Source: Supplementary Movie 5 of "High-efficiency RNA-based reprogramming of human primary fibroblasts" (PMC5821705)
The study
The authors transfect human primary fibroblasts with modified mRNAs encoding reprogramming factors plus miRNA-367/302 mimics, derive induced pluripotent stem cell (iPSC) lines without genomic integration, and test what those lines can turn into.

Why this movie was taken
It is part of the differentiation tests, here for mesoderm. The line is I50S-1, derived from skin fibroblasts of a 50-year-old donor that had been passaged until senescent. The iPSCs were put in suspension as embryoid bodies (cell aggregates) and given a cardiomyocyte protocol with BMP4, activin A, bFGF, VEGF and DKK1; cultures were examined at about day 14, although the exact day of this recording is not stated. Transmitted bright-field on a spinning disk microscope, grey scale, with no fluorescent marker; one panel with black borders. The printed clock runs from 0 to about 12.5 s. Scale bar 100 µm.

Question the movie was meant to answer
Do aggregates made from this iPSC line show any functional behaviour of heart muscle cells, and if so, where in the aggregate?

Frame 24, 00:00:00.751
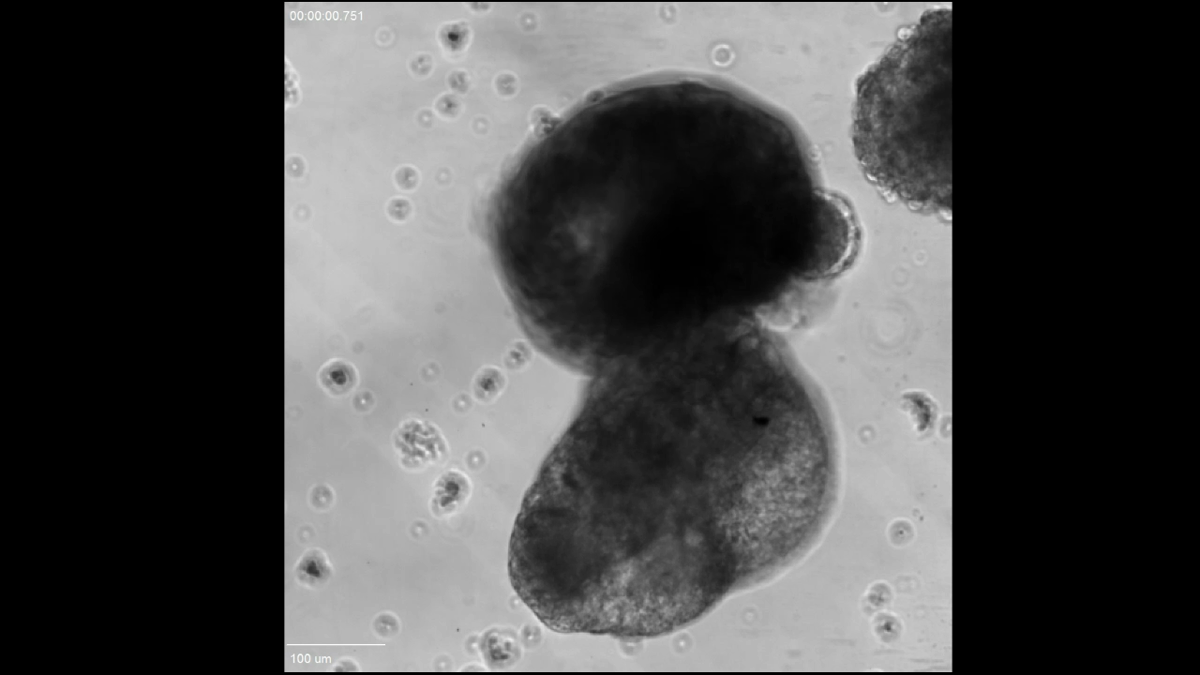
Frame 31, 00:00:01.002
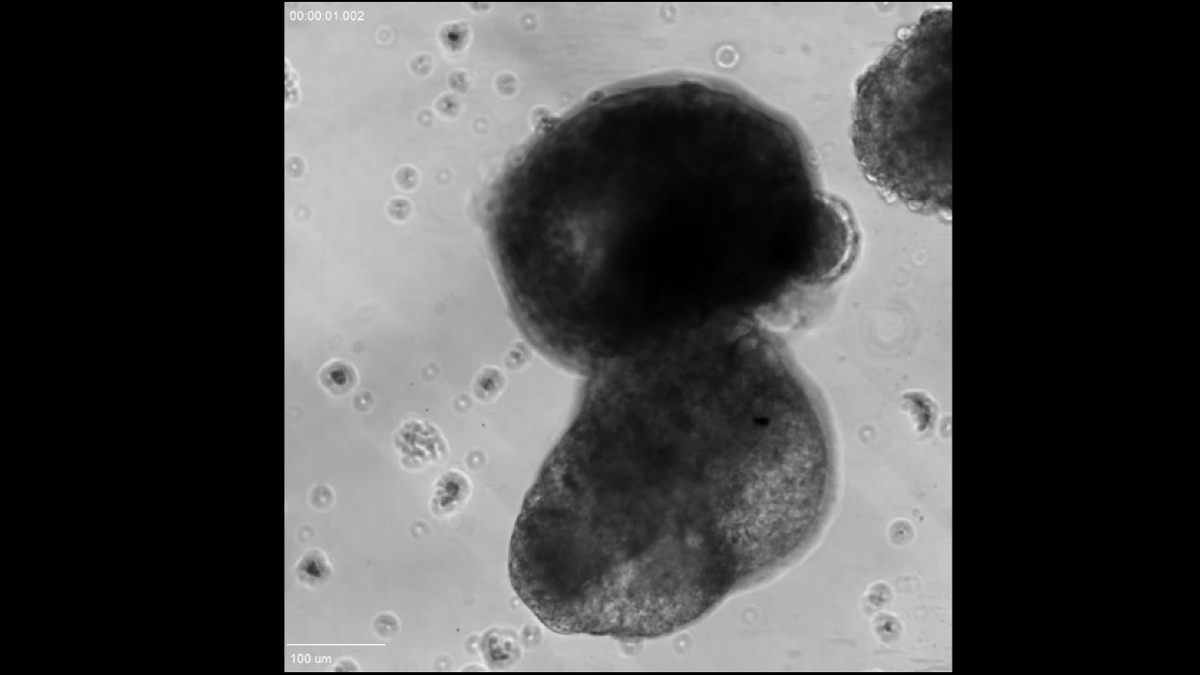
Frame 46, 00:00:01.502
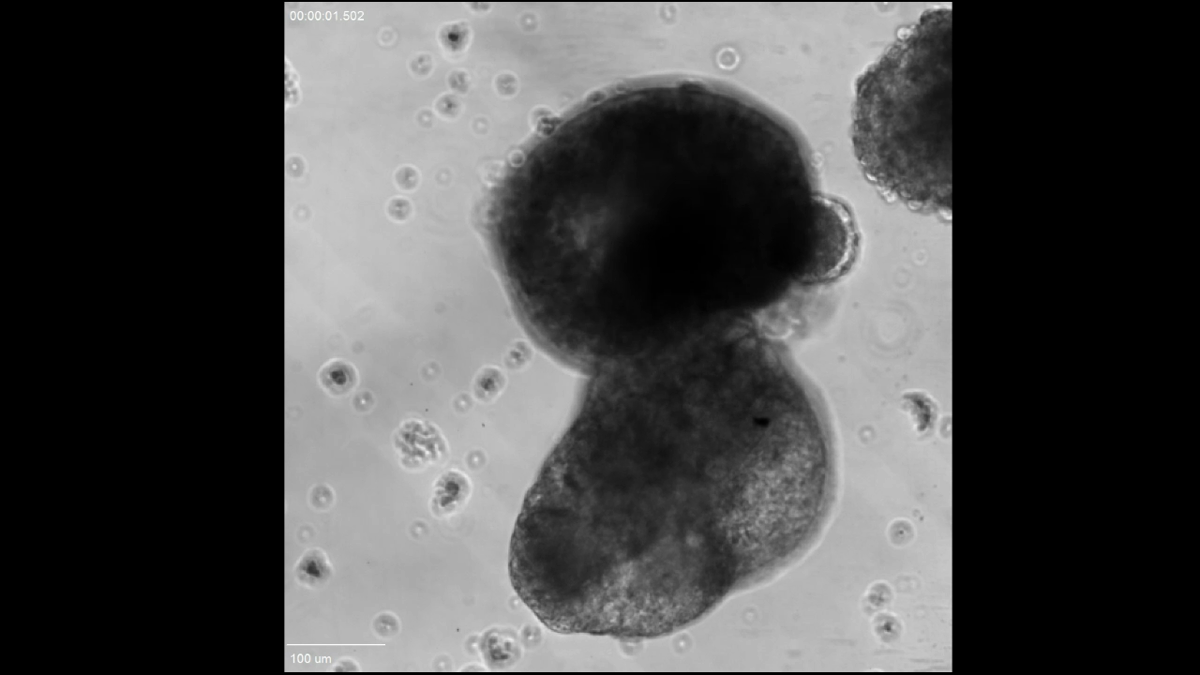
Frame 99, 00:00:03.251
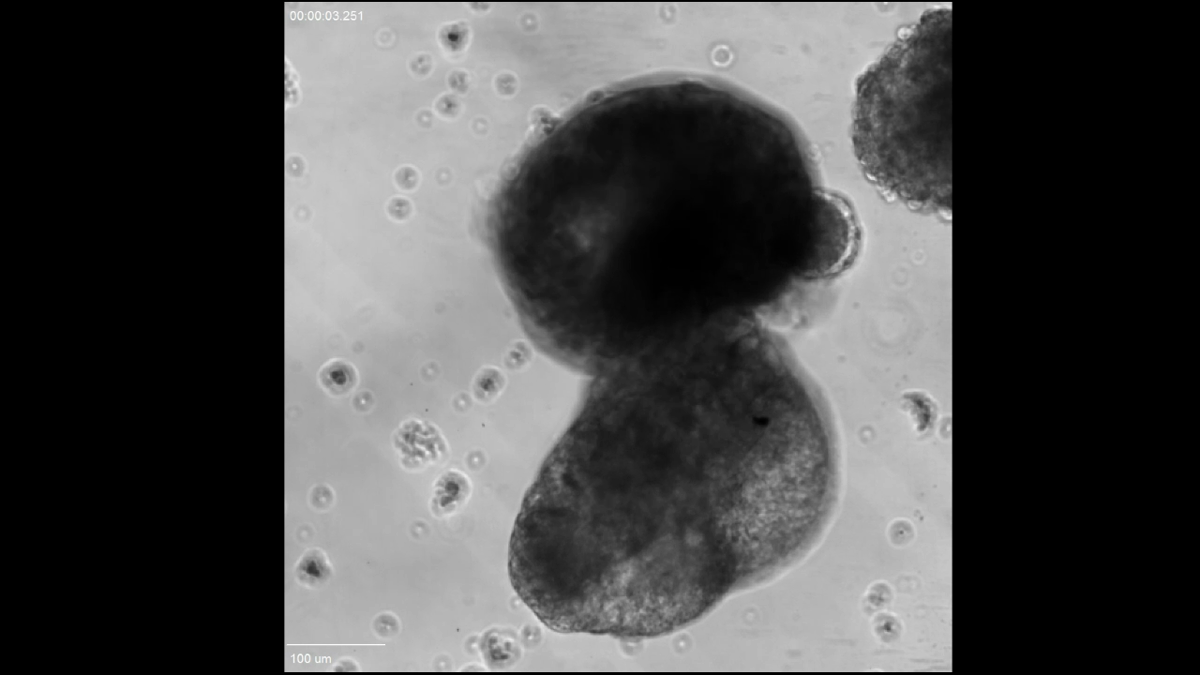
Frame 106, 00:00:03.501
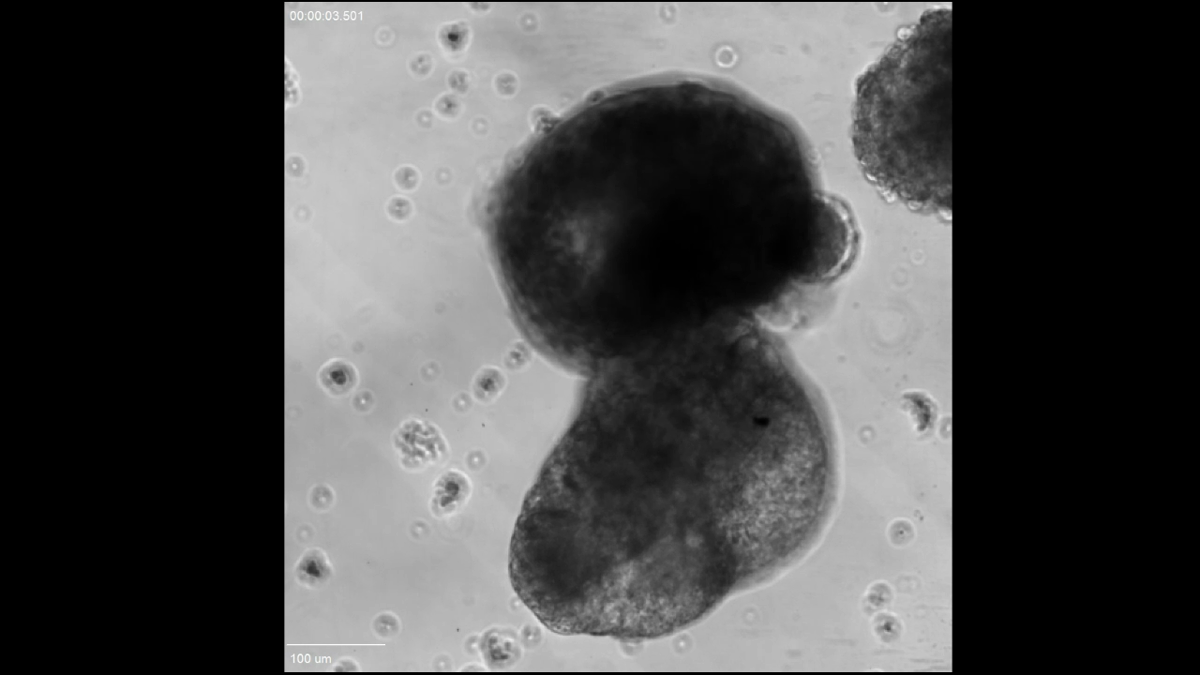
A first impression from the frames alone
Both sides of the upper lobe pass their resting positions during relaxation, which inertia probably cannot explain. Seen: in the beats followed through relaxation, the bud falls about 2 µm below rest. The opposite flank first moves inward, then swings outward past rest, and it returns only after the bud has recoiled. Known: at this size (hundreds of µm) and speed (tens of µm per second) in water-like medium, viscous drag far outweighs inertia, so one relaxing elastic element should creep back to rest without overshooting. Inference: the notes' 'elastic rebound' is incomplete. Either a second group of cells shortens later in the opaque lobe, or two parts relax at different rates and pull against each other. The first option would mean two contraction domains firing in sequence within each beat.

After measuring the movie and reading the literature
A beating cell ball swings past rest
In all five heartbeats of one stem-cell-derived aggregate, parts of it move one way, cross their resting positions to the other side and then settle; this is real and not inertia, but the movie cannot tell whether two muscle regions fire in turn or one beat simply plays out unevenly in sluggish, tilting tissue.

What cannot be tested comes first. The movie has no calcium or voltage signal and no pacing, so the reader's main idea, two contraction domains firing in sequence, is untested. I tried to measure a firing delay from the motion. The method fitted assumed onset differences from 0 to 0.5 s with 3.4-4.3% unexplained, and could not recover a simulated delay of 0.3 s.

What is seen is solid, in one aggregate and 5 of 5 beats. There is one new image per 0.25 s, but the period, 2.54 s, slightly exceeds ten samples, so the beats fold into one trace with steps of about 40 ms. The bud rises 3-4 µm and then falls 1.6-2.3 µm below rest. The paler patch moves 0.5-1.4 µm inward and then 3-4 µm outward. Resting scatter is 0.02-0.04 px for these tracks. A neighbouring aggregate and a mark in the lower lobe stay almost still. One timing detail needs correcting: the flank starts outward while the bud is at its peak, so this is a second phase of the beat and not just an overshoot in relaxation.

Two explanations can be set aside. Inertia is far too weak (Reynolds number about 0.02, a check, viscosity assumed). Roll about one fixed axis would retrace its path, yet one variable leaves 33-38% of the motion unexplained in each of the five beats. Rocking about changing axes remains possible: it leaves 5%, against at least 11.5% in 40 surrogates, and parts of the lobe lose focus during the beat.

So at least two time courses are needed, and their cause is inferred. A single activation with tissue lag fits well and is simplest biologically, but it requires large opposing motions that mostly cancel. Two regions in sequence, or two that start together and last for different times, fit nearly as well. I put these at about 50%, 25% and 20%.

The reversal exceeds 30% of the main excursion in 52 of 91 moving patches here, and in 1 of 97, 6 of 84, 1 of 68 and 6 of 109 in Movies 1-4. With a 20% threshold the contrast weakens (66 of 91 here; 19 of 68 and 27 of 109 in Movies 3 and 4).

The paper uses these movies only as proof of beating. Regional order in contraction and relaxation is known in stem-cell heart sheets (PMC7511828), and rebound stretch in dyssynchronous ventricles (PMC10716988). What remains new is a measured crossing of rest in one suspended aggregate, with an ordinary family of candidate causes.

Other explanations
1. Two regions firing in sequence (reader's first option), about 25%. For: a second pulse of free shape starting 0.1-0.5 s later leaves 3.4-4.0%. Against: not needed; pulses of identical shape fit progressively worse above 0.25 s (5.2% at 0.30, 14% at 0.45 s). That limit holds only for identical shapes.
2. Synchronous start, different durations or relaxation rates (reader's second option), about 20%. For: free shapes with zero onset difference leave 4.3%, cancellation 1.7. Against: slightly worse than the others; the stricter version left 4.5% but was degenerate.
3. Projection of roll about one axis, under 3%: path does not retrace in 5 of 5 beats. Multi-axis rocking is NOT excluded and may carry most of the motion, but it still needs two time courses.
4. Inertial rebound, under 1%: Reynolds number about 0.02, momentum decay 9-40 ms with an assumed viscosity, against a reversal lasting about 0.6 s. The reader was right here.
5. Artefact (drift, splice, repeats, tracking), under 2%: controls still and beats agree. Focus change may bias the smooth flank edge; bud and patch agree with it.

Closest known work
NEAREST, opened: PMC7511828 (passages). In hiPSC-cardiomyocyte sheets contraction need not start in the electrical order, relaxation propagates, the centre may be passively stretched, and pacing site changes motion direction. Same: order and direction of motion differ by region. Differs: attached, older monolayer; no crossing of rest in the passages read.
PMC10716988 (opened, passages): early shortening then 'systolic rebound stretch' of the early wall in dyssynchronous ventricles, modelled with 0-90 ms delays. Same: a delay between regions reverses local motion. Differs: pressurised ventricle; strain, not swing of a loose lobe.
PMC6895104 (opened, passages): several contraction origins with timing between them in beating tissue; no crossing of rest in the passages read.
PMC10643565 (opened, passages): cardiomyocyte clusters filmed at many planes and angles; times differ with depth and orientation; gel-embedded, no reversal in the passages read.
PMC5618030, PMC5805275: search abstracts only.
LEFT AS NEW: only a measured, repeatable crossing of rest in one freely suspended aggregate. Eight searches found no such report, which is a limited search.

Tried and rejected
My first draft claimed that the delay is at most about 0.2 s and that the 0.45 s gap between peaks is not a firing delay. A check withdrew both: the limit came from assuming identical pulses, and a simulated 0.3 s delay could not be recovered. The two-free-pulse fit of a check, which converged on near-synchronous onsets, is likewise not evidence for synchrony.
Also: first tracker failed on a library argument, replaced; a memory failure on other movies was redone; a path-length period search was flat, leave-one-beat-out worked; radial edge tracking with in-plane rigid fit left flank bulging unexplained; estimating sources from the first and last loop directions was dropped as it implies large cancelling motions.
Not run, because the movie cannot supply it: calcium or voltage imaging, pacing, blebbistatin, true 3D tracking. Phase folding of Movies 1-4 was not done.

